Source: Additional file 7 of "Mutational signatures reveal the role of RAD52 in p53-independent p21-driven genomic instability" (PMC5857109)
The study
The authors use human cell lines lacking working p53 in which the protein p21 can be switched on with doxycycline (Tet-ON), and ask how prolonged p21 expression affects DNA repair. One test is to damage DNA in living cells with a laser and film fluorescently tagged repair proteins.

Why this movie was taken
It is the uninduced control (Tet-OFF, p21 not switched on) in Saos2 cancer cells, to compare with induced cells. Cells were transfected with YFP-Rad52, a tagged DNA repair protein; the single grey channel should be its fluorescence. In general, damage was made with a pulsed 355 nm UVA laser along an 8 µm line inside the nucleus; the line is not marked in the two frames seen. Widefield-type live imaging, 63× water lens, sCMOS camera. One panel; the printed clock runs from 0 to 1062 sec, over 355 frames (about 3 s apart if even). No scale bar is visible; the moment of the laser hit is not stated.

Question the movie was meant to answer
Does the distribution of YFP-Rad52 change after laser damage in uninduced cells, and if so where and when?

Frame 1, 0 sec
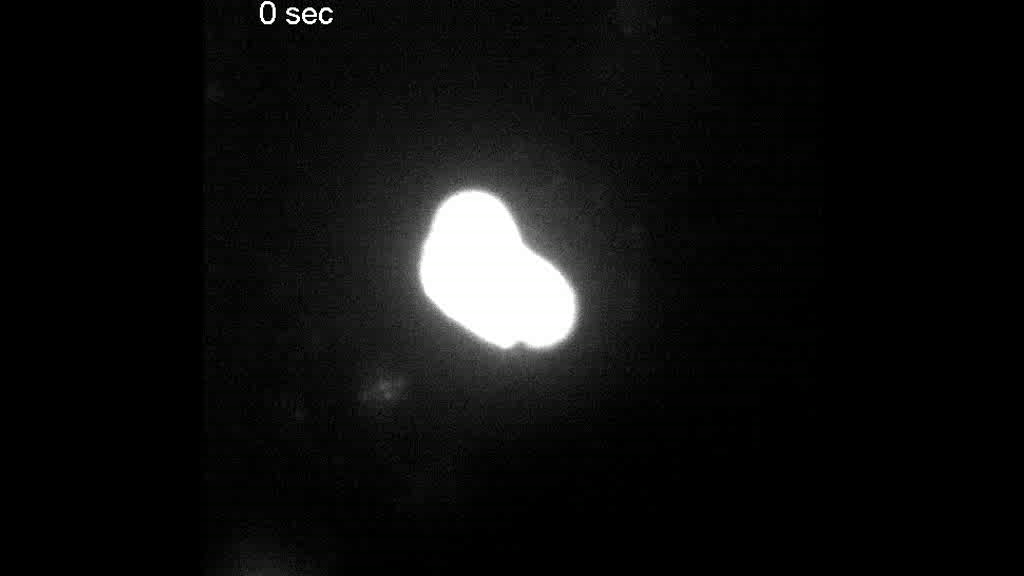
This Saos2 nucleus is filled with YFP-Rad52, a repair protein that, from other work, forms rings that bind single-stranded DNA and anneal complementary strands. When a double-strand break is resected, RPA coats the exposed strands, and Rad52 can then join matching repeats (single-strand annealing, which deletes the sequence between them) or support break-induced replication. In human cells BRCA2 does most of the Rad51 loading, so Rad52 serves largely as an alternative route. Without damage, much of the Rad52 usually diffuses through the nucleoplasm, some of it in foci. The UVA laser should create dense lesions along a short line, and the test is whether mobile Rad52 is captured there when p21 has not been induced.

At 0 sec the tagged protein is overwhelmingly nuclear, ending sharply at a lobed, notched outline; such irregular nuclei are common in cancer cells. The surroundings carry only a faint haze, probably mostly out-of-focus light, and neighbouring cells are barely detectable, as expected if they took up little or no plasmid. No Rad52 stripe is visible, but the nuclear signal is saturated, so foci or early recruitment could be hidden. The frame therefore establishes strong nuclear expression, but not an even distribution or an undamaged state.

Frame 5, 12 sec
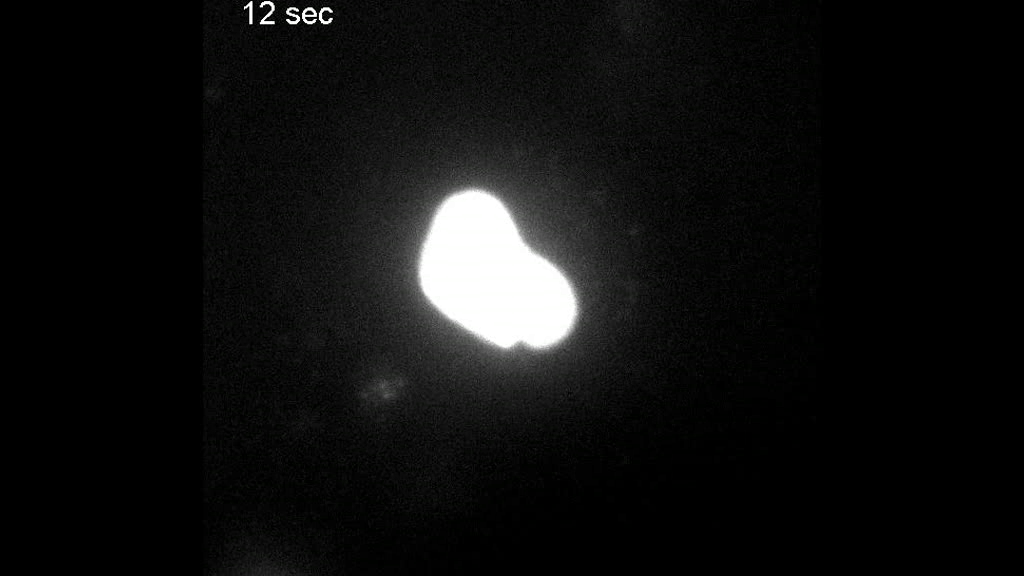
YFP-Rad52 stays confined to the nucleus through these 12 seconds, with no visible change in the nuclear lobes, the notch or the surrounding haze. The protein has not spilled detectably into the cytoplasm, so there is no sign of nuclear envelope rupture, and the cell has neither rounded up nor shrunk.

No stripe appears, but capture at a laser line would only move Rad52 around within the nucleus, and the saturated signal could hide that. Even if the laser has already fired, an early absence would not be surprising: in other work, nucleases need minutes to resect many breaks into the long single strands that Rad52 binds, although some repair factors reach laser damage within seconds through poly(ADP-ribose) signalling. This interval therefore shows stable nuclear retention, and leaves open whether Rad52 has begun to respond.

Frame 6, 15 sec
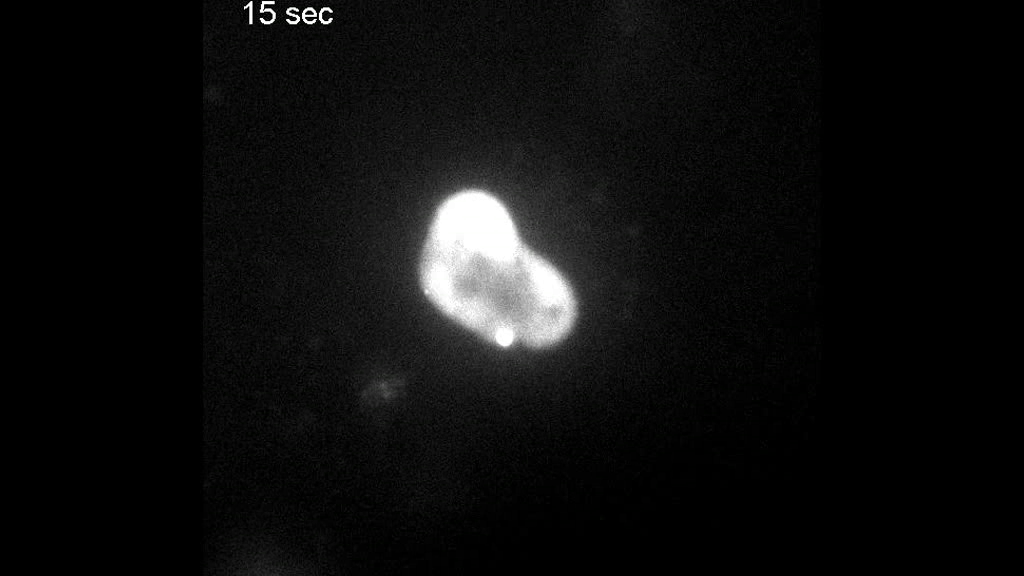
The laser has most probably just fired: within 3 s, YFP-Rad52 fluorescence falls steeply through the middle and lower nucleus, while the upper lobe stays saturated. Degradation or export could hardly act this fast; the nuclear outline holds and no signal appears in the cytoplasm. The faint neighbouring object keeps its brightness, which argues against a camera or display change. The UVA pulses have therefore probably bleached YFP, leaving much of the Rad52 present but dark. Loss well beyond a thin line suggests out-of-focus bleaching and mixing of mobile protein, not yet complete across the lobes. Nucleoli may add to the darker centre.

A compact focus now stands out beside the notch. It was probably there already, hidden by saturation, since a small bulge marked its position at 12 s; bound Rad52 that exchanges slowly would keep its unbleached YFP. No enriched stripe is visible, so this is depletion of signal, not evidence of recruitment.

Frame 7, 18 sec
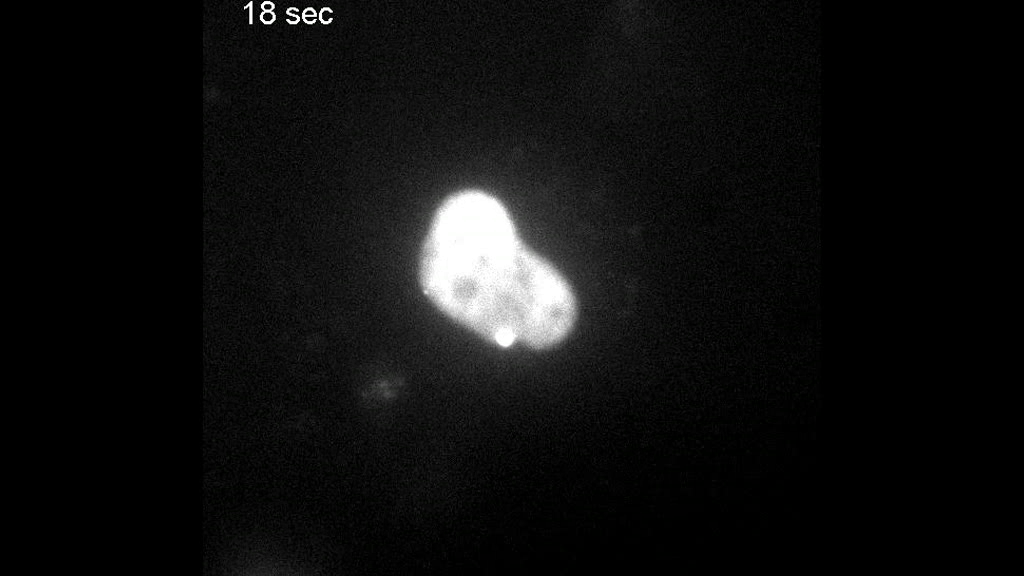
Mobile YFP-Rad52 is now flowing back into the bleached region: over 3 s the middle and lower nucleus brighten markedly, and the steep step below the upper lobe softens as signal spreads downward. New synthesis and YFP maturation are far too slow for this, so unbleached protein is probably diffusing in from the upper lobe and flanks, with some YFP perhaps also recovering from a reversible dark state. This supports bleaching over loss of protein, and shows that a large share of Rad52 is free to move. The matching loss from the upper lobe cannot be seen while it remains saturated.

The refilling leaves rounded dim patches, the clearest in the left-middle nucleus and a smaller one in the right lobe that was already present. These are probably nucleoli, which Rad52 enters poorly. The focus beside the notch stays put. No enriched line appears, so this is redistribution by mixing, with no sign yet of capture at damage.

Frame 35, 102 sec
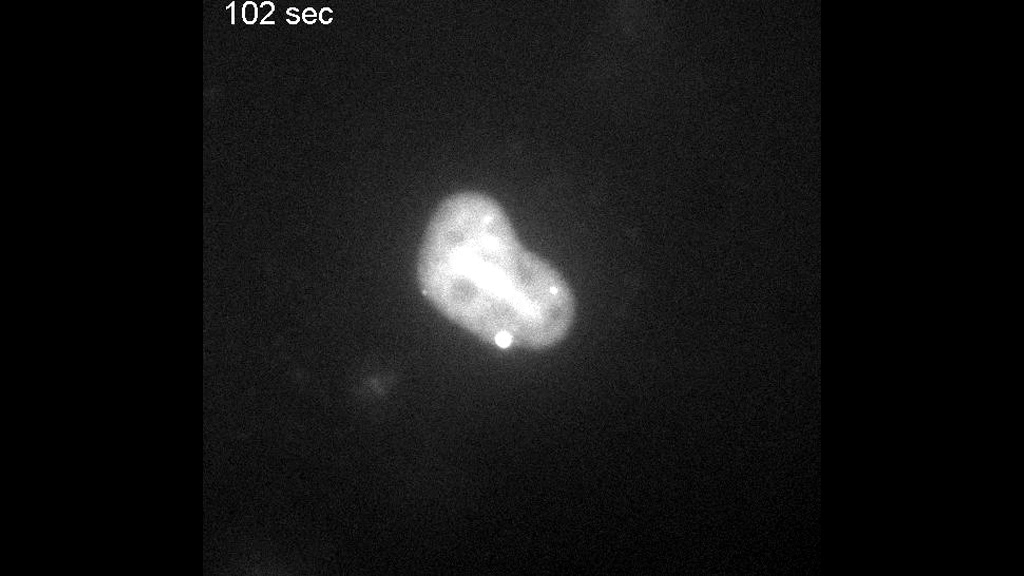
YFP-Rad52 is now being captured along what is almost certainly the laser track. By 21–24 s a narrow ridge of signal already stands above the chromatin on either side of it in the right lobe, and by 102 s a straight band is clear between the dim, probably nucleolar patches. It crosses chromatin that was bleached to among the dimmest at 15 s, so mixing alone cannot explain it: mobile Rad52 must be entering and being held there.

Visible capture within about 6–9 s of the first bleached view is faster than I suggested earlier, and too early for extensive resection. Rad52 may first bind short single-stranded stretches, RNA–DNA hybrids or early signalling partners; the movie cannot distinguish these.

The upper lobe loses its saturation as the band sharpens, consistent with mixing and a draining mobile pool, though imaging bleaching probably contributes. The band's core is still clipped, so how much Rad52 gathers cannot be measured. Small foci in the right and upper lobes become visible; they may be newly formed or simply unmasked. Capture therefore does not require p21 induction.

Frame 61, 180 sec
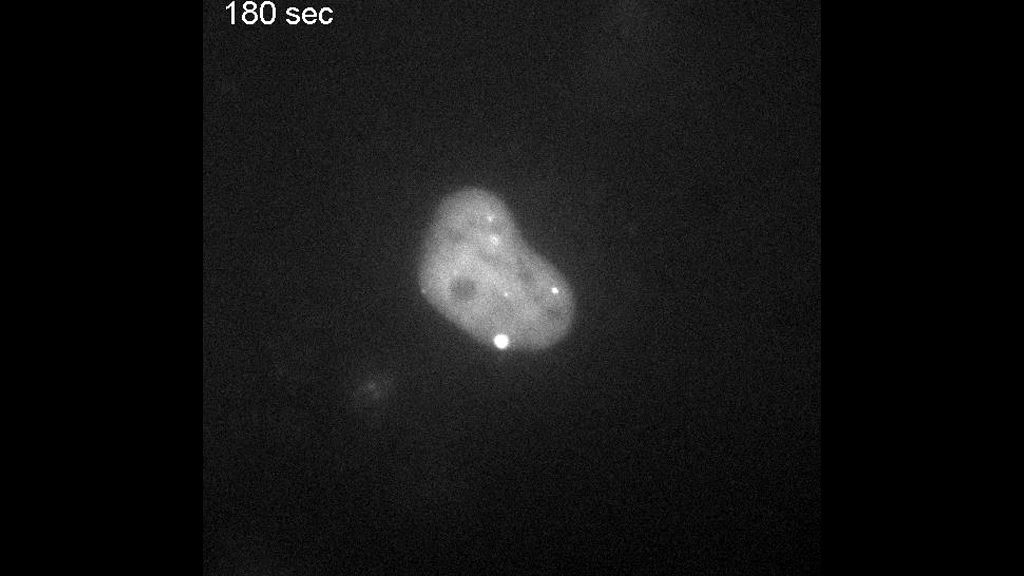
The damage track is now letting go of Rad52. The band has visibly weakened by 114 s, but it is still plain at about 140 s; it keeps roughly half of its 102 s contrast near 155 s and about a third at 180 s, when only a trace remains, hard to see by eye. The whole nucleus dims as well, probably because imaging bleaches YFP, but uniform bleaching would lower band and nucleoplasm in proportion and leave the band's contrast. Its decline therefore points to net release, with freed Rad52 mixing back into the mobile pool.

Capture that peaks and largely drains within about three minutes fits a short-lived early signal better than stable loading on resected DNA. In other work, poly(ADP-ribose) turns over within seconds to minutes and PARP-1 itself leaves laser damage over about ten minutes (PMC6609622), so it is a plausible but untested tether. Release does not show that the breaks are repaired.

The foci persist, so Rad52 there is held differently or turns over at stable sites. A small focus emerges within the former track, either newly formed or unmasked as the band fades.

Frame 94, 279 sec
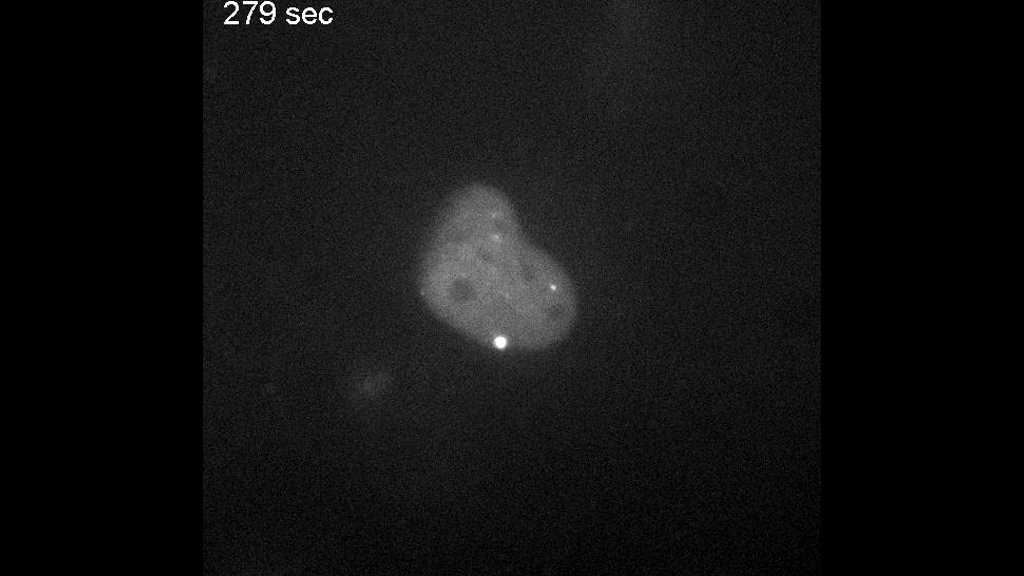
Rad52 settles into a mostly mobile state with no second wave of capture. The last trace of the band sinks into the nucleoplasm's own texture by about 200 s and does not return, while the nucleoplasmic Rad52 dims gradually and the probable nucleoli persist. That steady, nucleus-wide decline without cytoplasmic gain fits continued imaging bleaching better than export, although some protein loss cannot be excluded.

Four to five minutes after the probable hit, resection has therefore not built a visible store of Rad52 on the track. This may be too early: after ion irradiation, Rad52 foci take from under ten minutes to about three hours to become visible, depending on dose and damage density (PMC3408406).

The small focus in the track fades in step with the nucleoplasm but stays, so it is a lasting site rather than a growing repair centre. The right-lobe and upper foci also weaken and persist. The large peripheral focus remains saturated, so its turnover cannot be judged; it may be a dense assembly of overexpressed protein.

The nucleus itself is slowly changing shape: the upper lobe tapers and its outer flank retreats by about a twentieth of the nuclear width, so the cell is probably moving or the nucleus turning.

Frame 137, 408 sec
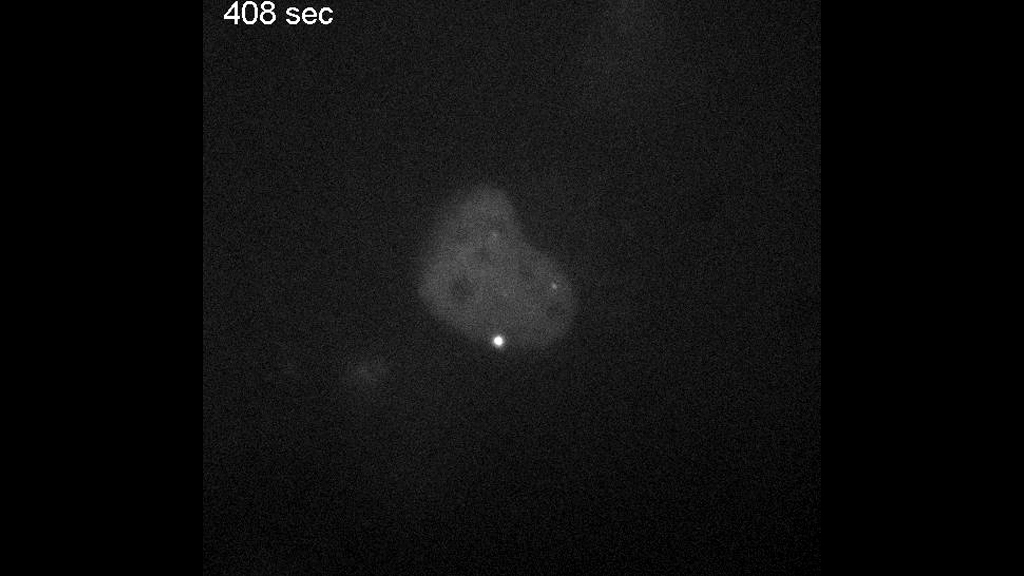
Rad52 remains in the mostly mobile state, with no renewed capture about six and a half minutes after the probable laser hit. The nucleoplasm dims to roughly half through these 129 s without a band returning, while Rad52 stays confined to the nucleus and excluded from the probable nucleoli. The compact neighbouring object shifts and also dims by about a quarter, but the hazy cell at the field edge keeps its brightness, which argues against a weaker lamp or a display change and favours continued YFP bleaching. Weak late loading could now be hard to see.

The right-lobe and upper foci fade roughly along with the nucleoplasm but persist. This is expected if bleaching affects bound and mobile Rad52 alike, so it need not mean the sites are dissolving. The small focus in the former track, hard to pick out in any one view by 408 s, is still there when neighbouring frames are combined, and keeps its contrast against the nucleoplasm without clear growth.

The peripheral focus appears smaller, probably because its saturated halo is bleaching inward; its core is still clipped, so true shrinkage or release of Rad52 cannot be established.

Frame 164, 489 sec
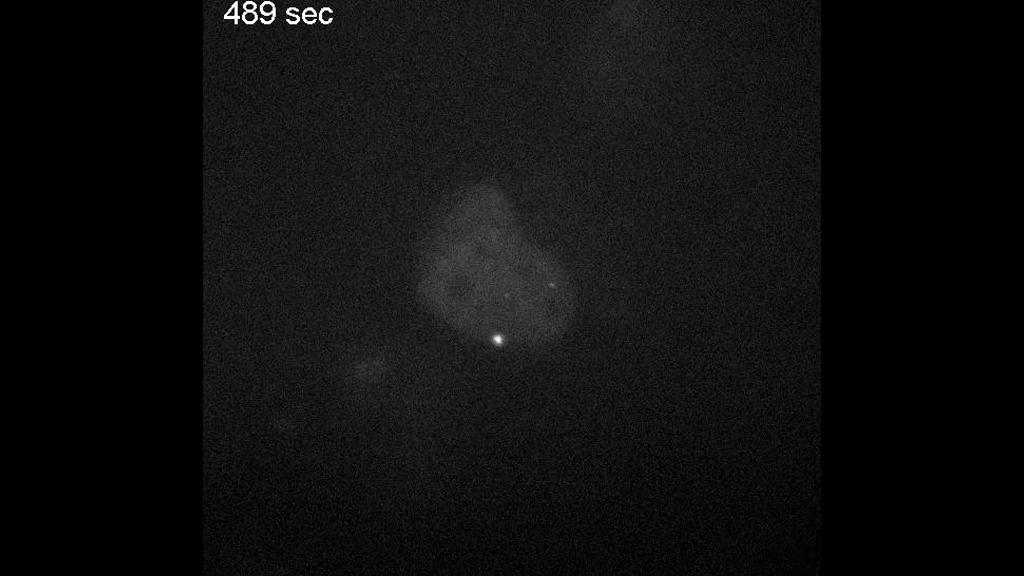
Rad52 still shows no obvious renewed capture along the track almost eight minutes after the probable hit: the mobile pool only dims further, stays nuclear and remains low in the probable nucleoli. Continued YFP bleaching explains this best, and the falling signal makes weak late loading harder to exclude.

The small focus in the former track has not dissolved. It is present throughout this interval, and its changing visibility, faint at 474 s and clearest at 489 s, is no more than noise on a weak, steady signal. This fits a lasting, tiny Rad52 site rather than growth. It could be an early repair site, but one spot cannot tie it to the laser damage.

The right-lobe focus persists, and both upper foci, hard to see in single views, remain detectable when neighbouring frames are combined, so they have faded with the nucleoplasm rather than released their Rad52. The peripheral assembly shrinks and dims but stays in place, with bleaching again the likeliest cause.

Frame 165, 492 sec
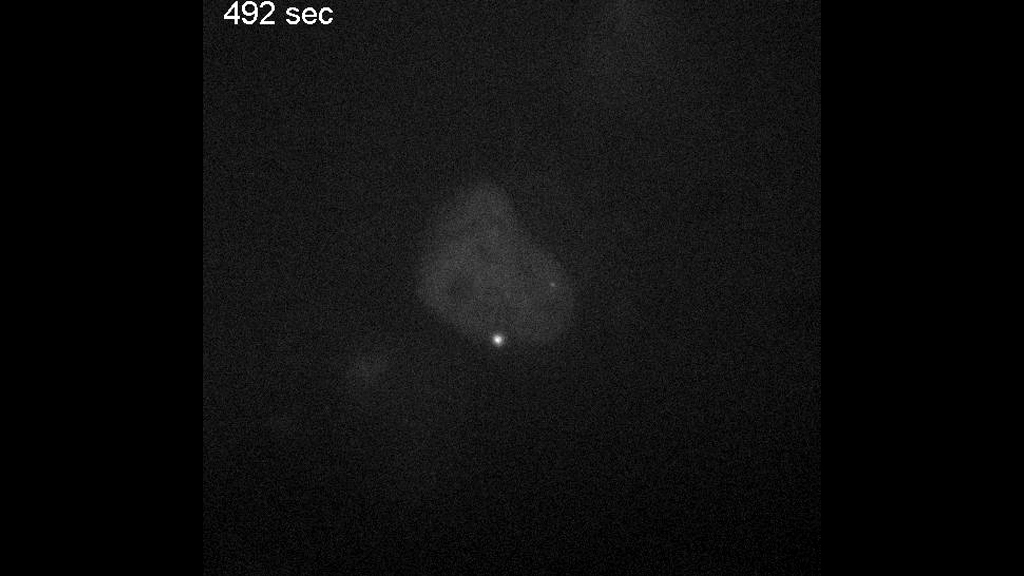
Rad52 distribution shows no real change over these 3 s: the mobile pool stays nuclear, at nearly the same brightness and low in the probable left nucleolus, and no band forms along the former track.

The small focus in the track, distinct at 489 s, is harder to tell apart at 492 s, but it is as strong as it was through most of the preceding half minute; the 489 s view was simply a bright moment in a noisy signal. The right-lobe focus keeps its contrast in the same place. The weaker look of the track focus is therefore neither release of Rad52 nor finished repair, and no focal shift is needed to explain it. The peripheral assembly holds its position and remains by far the brightest site, which fits a stable, dense store of Rad52 but does not reveal how quickly its molecules exchange.

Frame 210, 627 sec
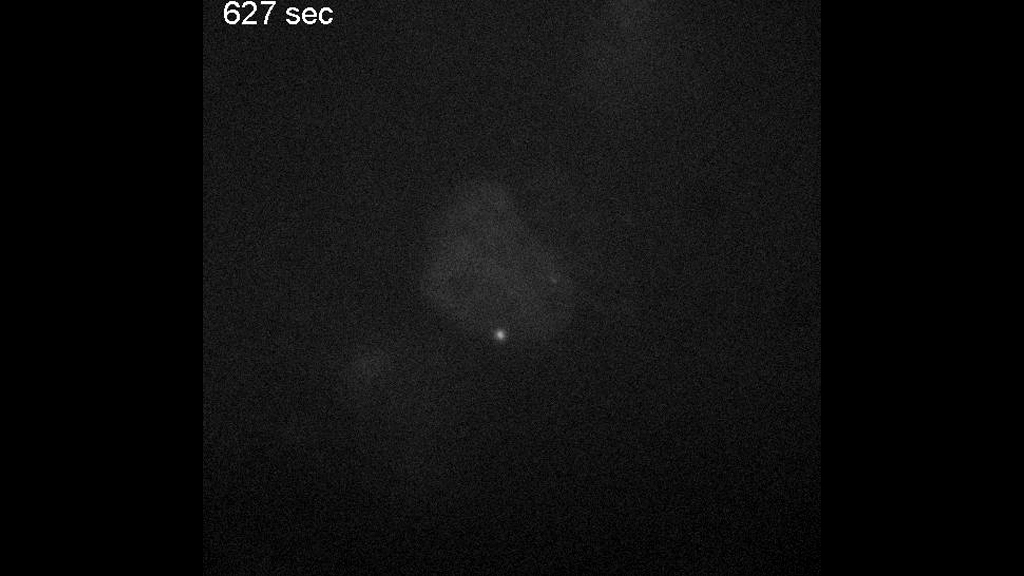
Rad52 remains mobile and nuclear about ten minutes after the probable hit, with still no obvious second capture on the track. Its signal sinks gradually toward background over these 135 s while the hazy cell at the field edge keeps its brightness, so continued YFP bleaching remains the best explanation. When frames from this stretch are combined, a faint straight line does show along or just beside the former track, about a tenth brighter than the remaining nucleoplasm. It may be a little slow, resection-dependent loading, but autofluorescence left by the laser or nuclear texture could look the same, so late recruitment stays open. The small track focus also persists in the combined view.

The peripheral assembly dims clearly and its core no longer looks clipped, so real loss of signal can now be seen there. Because the nucleoplasm fades too, bleaching can account for it without Rad52 leaving; whether the assembly exchanges molecules with the mobile pool remains open. The right-lobe focus weakens but persists. Both foci shift slightly in the same direction, as do the other cells, which fits a small drift of the whole field rather than movement of either site through chromatin.

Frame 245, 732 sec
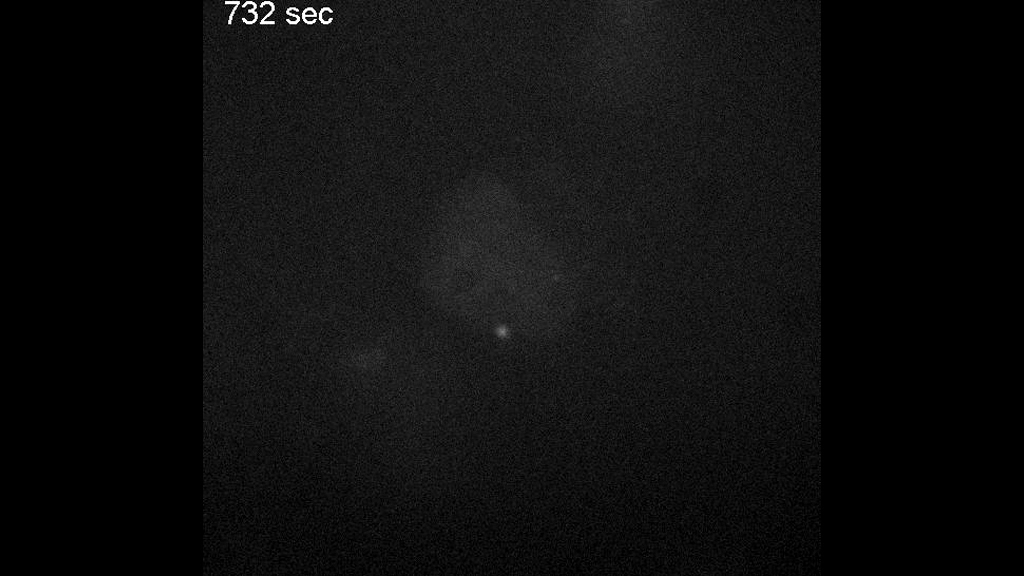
Rad52 stays mobile and nuclear, with no obvious second capture on the former track about twelve minutes after the probable hit. Its nucleoplasmic signal falls further over these 105 s and is now little above background in single views, with the left probable nucleolus just discernible. The faint line along or beside the track still shows when frames are combined, but its origin remains open.

The peripheral assembly becomes dimmer at its centre and broader, without breaking up or visibly releasing Rad52 into the surrounding nucleoplasm. Its total light falls by only about a tenth while its peak falls by more than a quarter, so defocus, or a real loosening of the assembly, now explains its softening better than bleaching or release. This cannot show whether the assembly exchanges Rad52. The right-lobe focus, at a different place and perhaps a different height, blurs less.

That focus looks nearly gone at 696 s and is plain at 714 s in the same place, but it is present throughout when frames are combined, so the gap is noise. Both foci again shift together with the other cells, supporting a small drift of the whole field.

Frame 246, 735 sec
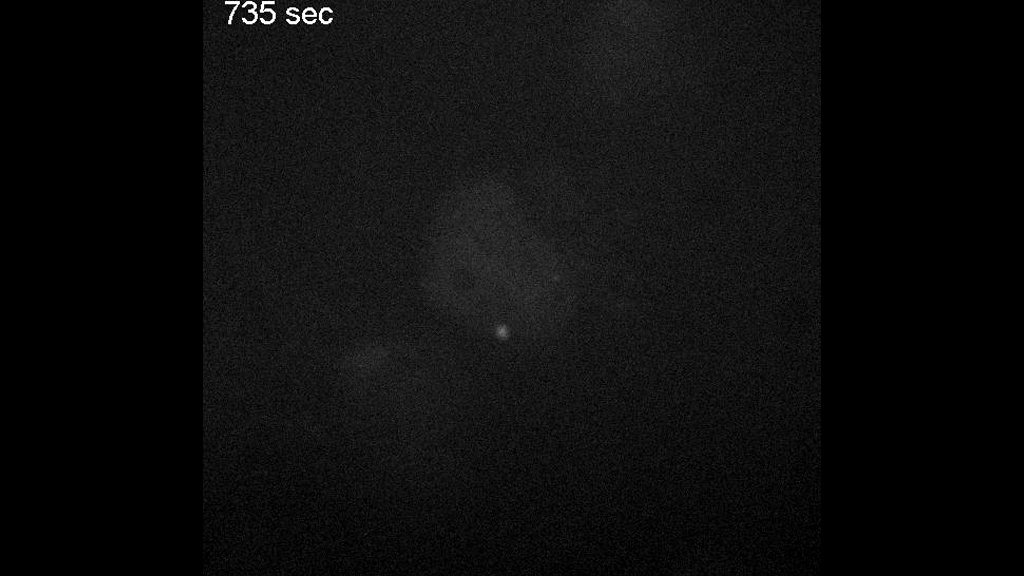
YFP-Rad52 shows no real redistribution over these 3 s: the mobile pool stays nuclear, little above background and lowest in the probable left nucleolus, and no band appears on the former track. The peripheral assembly keeps its place and roughly its brightness, with slight changes in its outline no larger than noise at this signal level.

The right-lobe focus is equally strong in both views, so there is no sign that Rad52 has left it. The steadiness fits the slow fading seen across longer intervals, as expected from gradual YFP bleaching rather than abrupt loss of protein. It does not mean Rad52 is static: molecules could exchange between the foci and the mobile pool without altering the average picture, and weak binding at damage would be invisible here.

